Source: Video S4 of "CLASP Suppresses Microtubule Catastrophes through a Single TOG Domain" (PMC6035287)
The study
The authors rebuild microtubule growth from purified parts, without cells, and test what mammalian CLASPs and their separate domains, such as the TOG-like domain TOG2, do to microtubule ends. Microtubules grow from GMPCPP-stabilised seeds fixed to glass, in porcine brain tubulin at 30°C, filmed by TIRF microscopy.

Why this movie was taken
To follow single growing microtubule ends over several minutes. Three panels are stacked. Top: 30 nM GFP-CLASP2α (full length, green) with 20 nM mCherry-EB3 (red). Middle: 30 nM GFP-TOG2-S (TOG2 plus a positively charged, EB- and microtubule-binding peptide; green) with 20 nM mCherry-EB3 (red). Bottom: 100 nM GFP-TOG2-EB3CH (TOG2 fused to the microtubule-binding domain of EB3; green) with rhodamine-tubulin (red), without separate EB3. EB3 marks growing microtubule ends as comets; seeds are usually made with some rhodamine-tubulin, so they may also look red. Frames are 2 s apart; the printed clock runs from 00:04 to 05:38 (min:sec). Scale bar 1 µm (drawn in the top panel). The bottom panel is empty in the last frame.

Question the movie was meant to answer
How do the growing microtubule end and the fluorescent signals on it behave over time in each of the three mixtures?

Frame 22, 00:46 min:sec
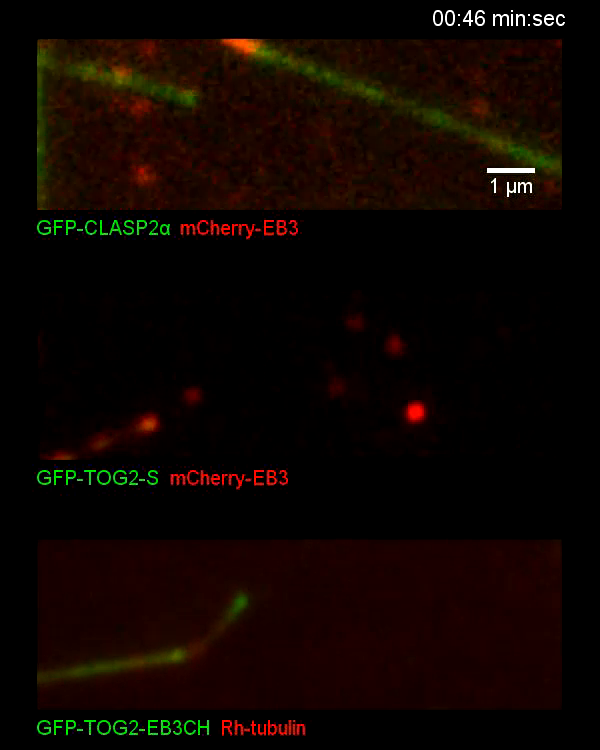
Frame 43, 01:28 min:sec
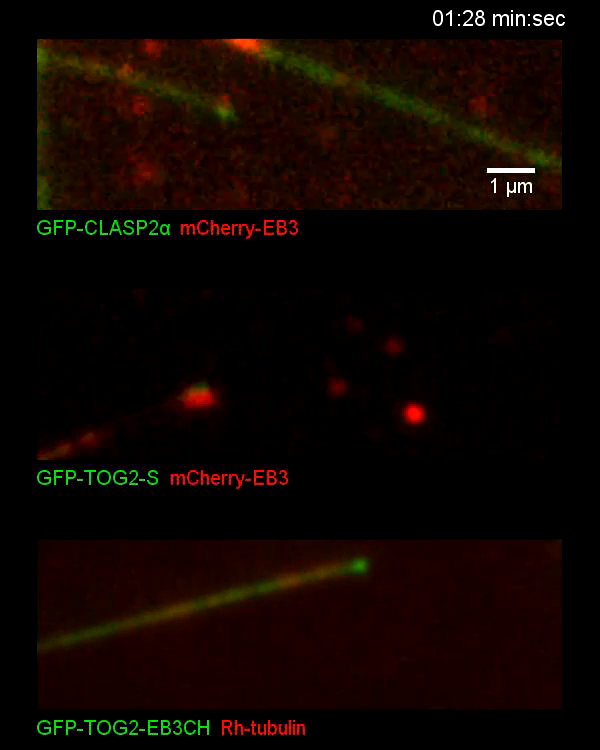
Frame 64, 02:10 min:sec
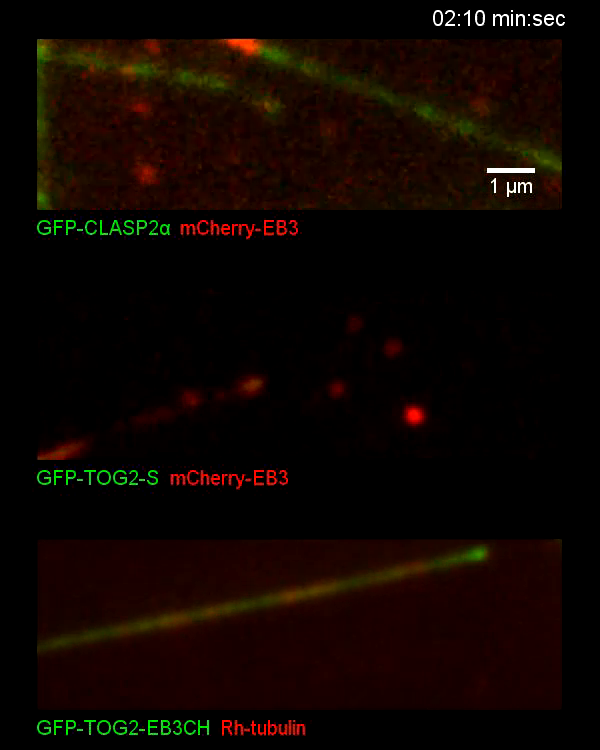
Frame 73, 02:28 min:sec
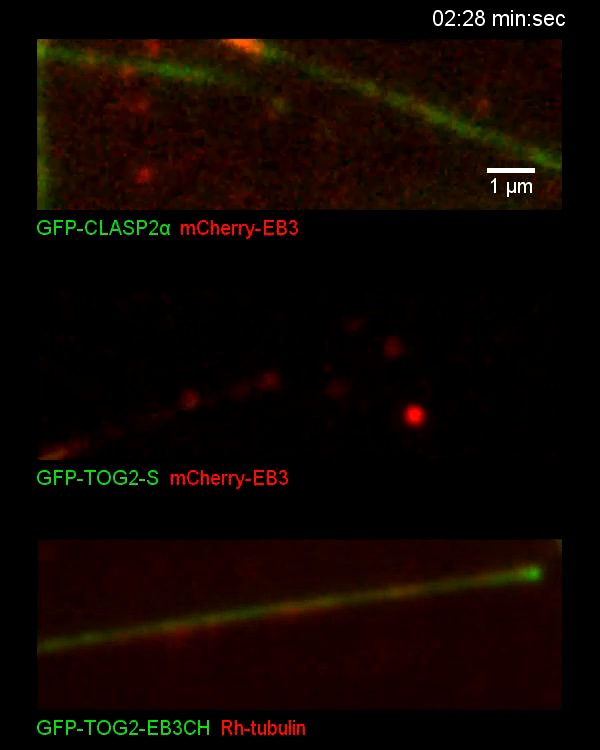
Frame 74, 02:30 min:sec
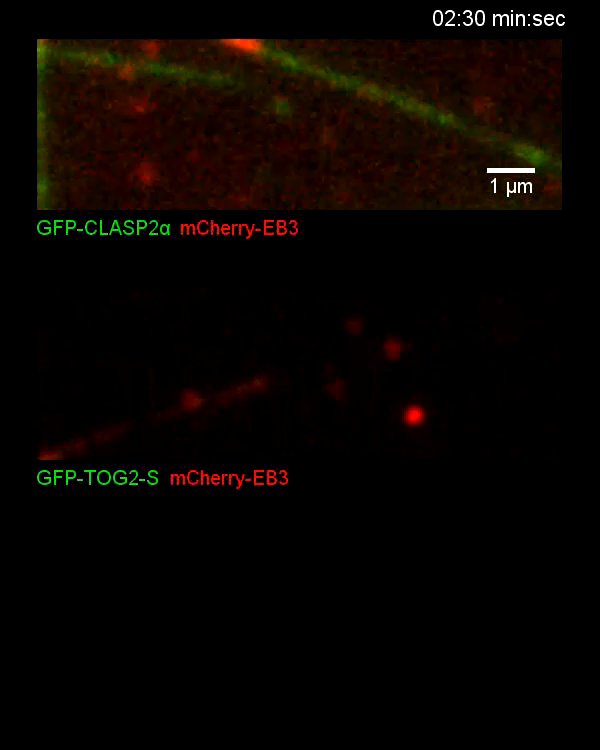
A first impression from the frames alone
Lagging fronts outrun leading tips by about twofold in all three mixtures. Seen: by the earlier measurements the rear front moves at roughly 6 against 3.3, 3.6 against 1.9 and 2.6 against 1.3 µm/min, although absolute speeds differ between mixtures. Inference: lagging protofilaments may add tubulin faster because an existing wall gives each subunit a lateral neighbour, or the leading partial end may grow unusually slowly. Because the ratio recurs with different constructs, it may be a property of the end rather than of one protein.

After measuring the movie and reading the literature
Faster rear comets are the paper's tip repair
In each of three filmed microtubules whose end had lost some strands, a second growth front came up from behind faster than the leading tip and caught it, an event the source paper already measures and names "tip repair".

A microtubule is a tube of about 13 strands, or protofilaments. When some stop growing, the rest can carry on as a partial end. In each panel of Video S4 such an end appears: dim, often bent, with a second bright front behind it that catches up and restores a straight tip.

First, what could not be shown. A common twofold ratio would need many events per mixture, complete ends in the same chamber and several tubulin concentrations. There is one event per panel, and the available tests go against a constant.

The rear front is faster in 3 of 3 microtubules. With CLASP2α it moves at 2.56 against 1.30 µm/min, a ratio of 1.97, but the ratio falls from 2.8 to 1.6 during the event. With TOG2-S it is 3.38 against 1.86, a ratio of 1.82, between 1.6 and 2.1 by thirds. For TOG2-EB3CH only six frames hold both fronts. A straight line gives 2.2, but following the bend gives 3.75 and tracking the two spots gives 3.4, with short windows from 2.0 to 4.1. So "about twofold" holds for 2 of 3. Drift is excluded by stationary spots.

A front that catches up must, by definition, be faster. A more useful comparison is the same microtubule's tip after merging: the rear exceeds it about 1.8 to 2.3 times in 3 of 3. In these events a slow leading end is therefore not the whole explanation. Faster addition along an existing partial wall fits, but is untested. In the one cell event (Video S5) the rear comet, about 9 µm/min, is slower than the merged tip, about 25, which speaks against a general rule.

The finding is in the source paper. The text says the rear comet moves more rapidly than the leading one and calls it tip repair. Figure 7C plots 65 events: by eye, rear 6.3, leading 1.9, before 2.3 and after 2.6 µm/min. That ratio is about 3.3, so two is not the typical value. Figure S7 adds durations, lengths and rear velocities over time, and the legend of this video names all three panels as tip repair. A later paper reports the same faster rear comet with drugs and EB3, without CLASP, which agrees with the reader's idea that it belongs to the end rather than one protein.

What remains is a comparison between constructs, which three events cannot support. I score it low.

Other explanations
1. Leading partial end slow, rear normal: contributes (CLASP2α 0.80 against 1.25 before; Figure 7C 1.9 against 2.3). As the main cause about 15%: against it, rear exceeds the merged tip in 3 of 3; for it, the cell rear comet is slower than the merged tip, and the TOG2-S rear speed of 3.4 is only about 1.25 times the average rate of the related L-TOG2-S (about 2.7, Figure 2C).
2. Selection: only fronts fast enough to catch up are seen as repair, and clear examples become videos. Explains a ratio above one; about 70% that it contributes.
3. Constant twofold ratio as a property of the end: about 5%; 2 of 3 event averages agree, within-event drift, TOG2-EB3CH curve measures and Figure 7C disagree.
4. Bending or tilt giving apparent motion: affects TOG2-EB3CH (2.2 against 3.4-3.75); cannot make the TOG2-S front over 47 frames; below 3% as full cause.
5. Second microtubule running along the first: about 3%; fronts merge, the lattice between is dimmer, the curl straightens as the rear passes.

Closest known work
Nearest, opened: PMC6035287 (source). Same events and measurement; mean ratio about 3.3, constructs not compared.
Opened in passages: PMC8713758. When stalled protofilaments regrow "a faster rear comet emerges and ultimately fuses with the leading one", with microtubule-stabilising drugs and EB3 and no CLASP. No ratio in the passages read.
Opened in passages: PMC7280784. CLASP2α turns partial protofilament assemblies into complete tubes; no front-speed ratio found.
Not opened: Doodhi et al. 2016, Curr Biol, cited by both for split comets with EB3 and eribulin; may hold rates.
Left as new: only a per-construct comparison of the ratio, with one event each, and it does not support a constant.

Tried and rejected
Fixed-line kymographs gave a false CLASP2α rear speed (3.8) and a projected TOG2-EB3CH ratio; replaced by lattice-following, arc-length and two-spot measures. The first kymographs used wrong panel lines and were redone. Ridge tracing of the steep curl in frames 13-19 was unreliable. The second microtubule in the CLASP2α panel has its tip outside the field, so no neighbour complete end could be measured. Six searches found no paper on a common rear-to-leading ratio.

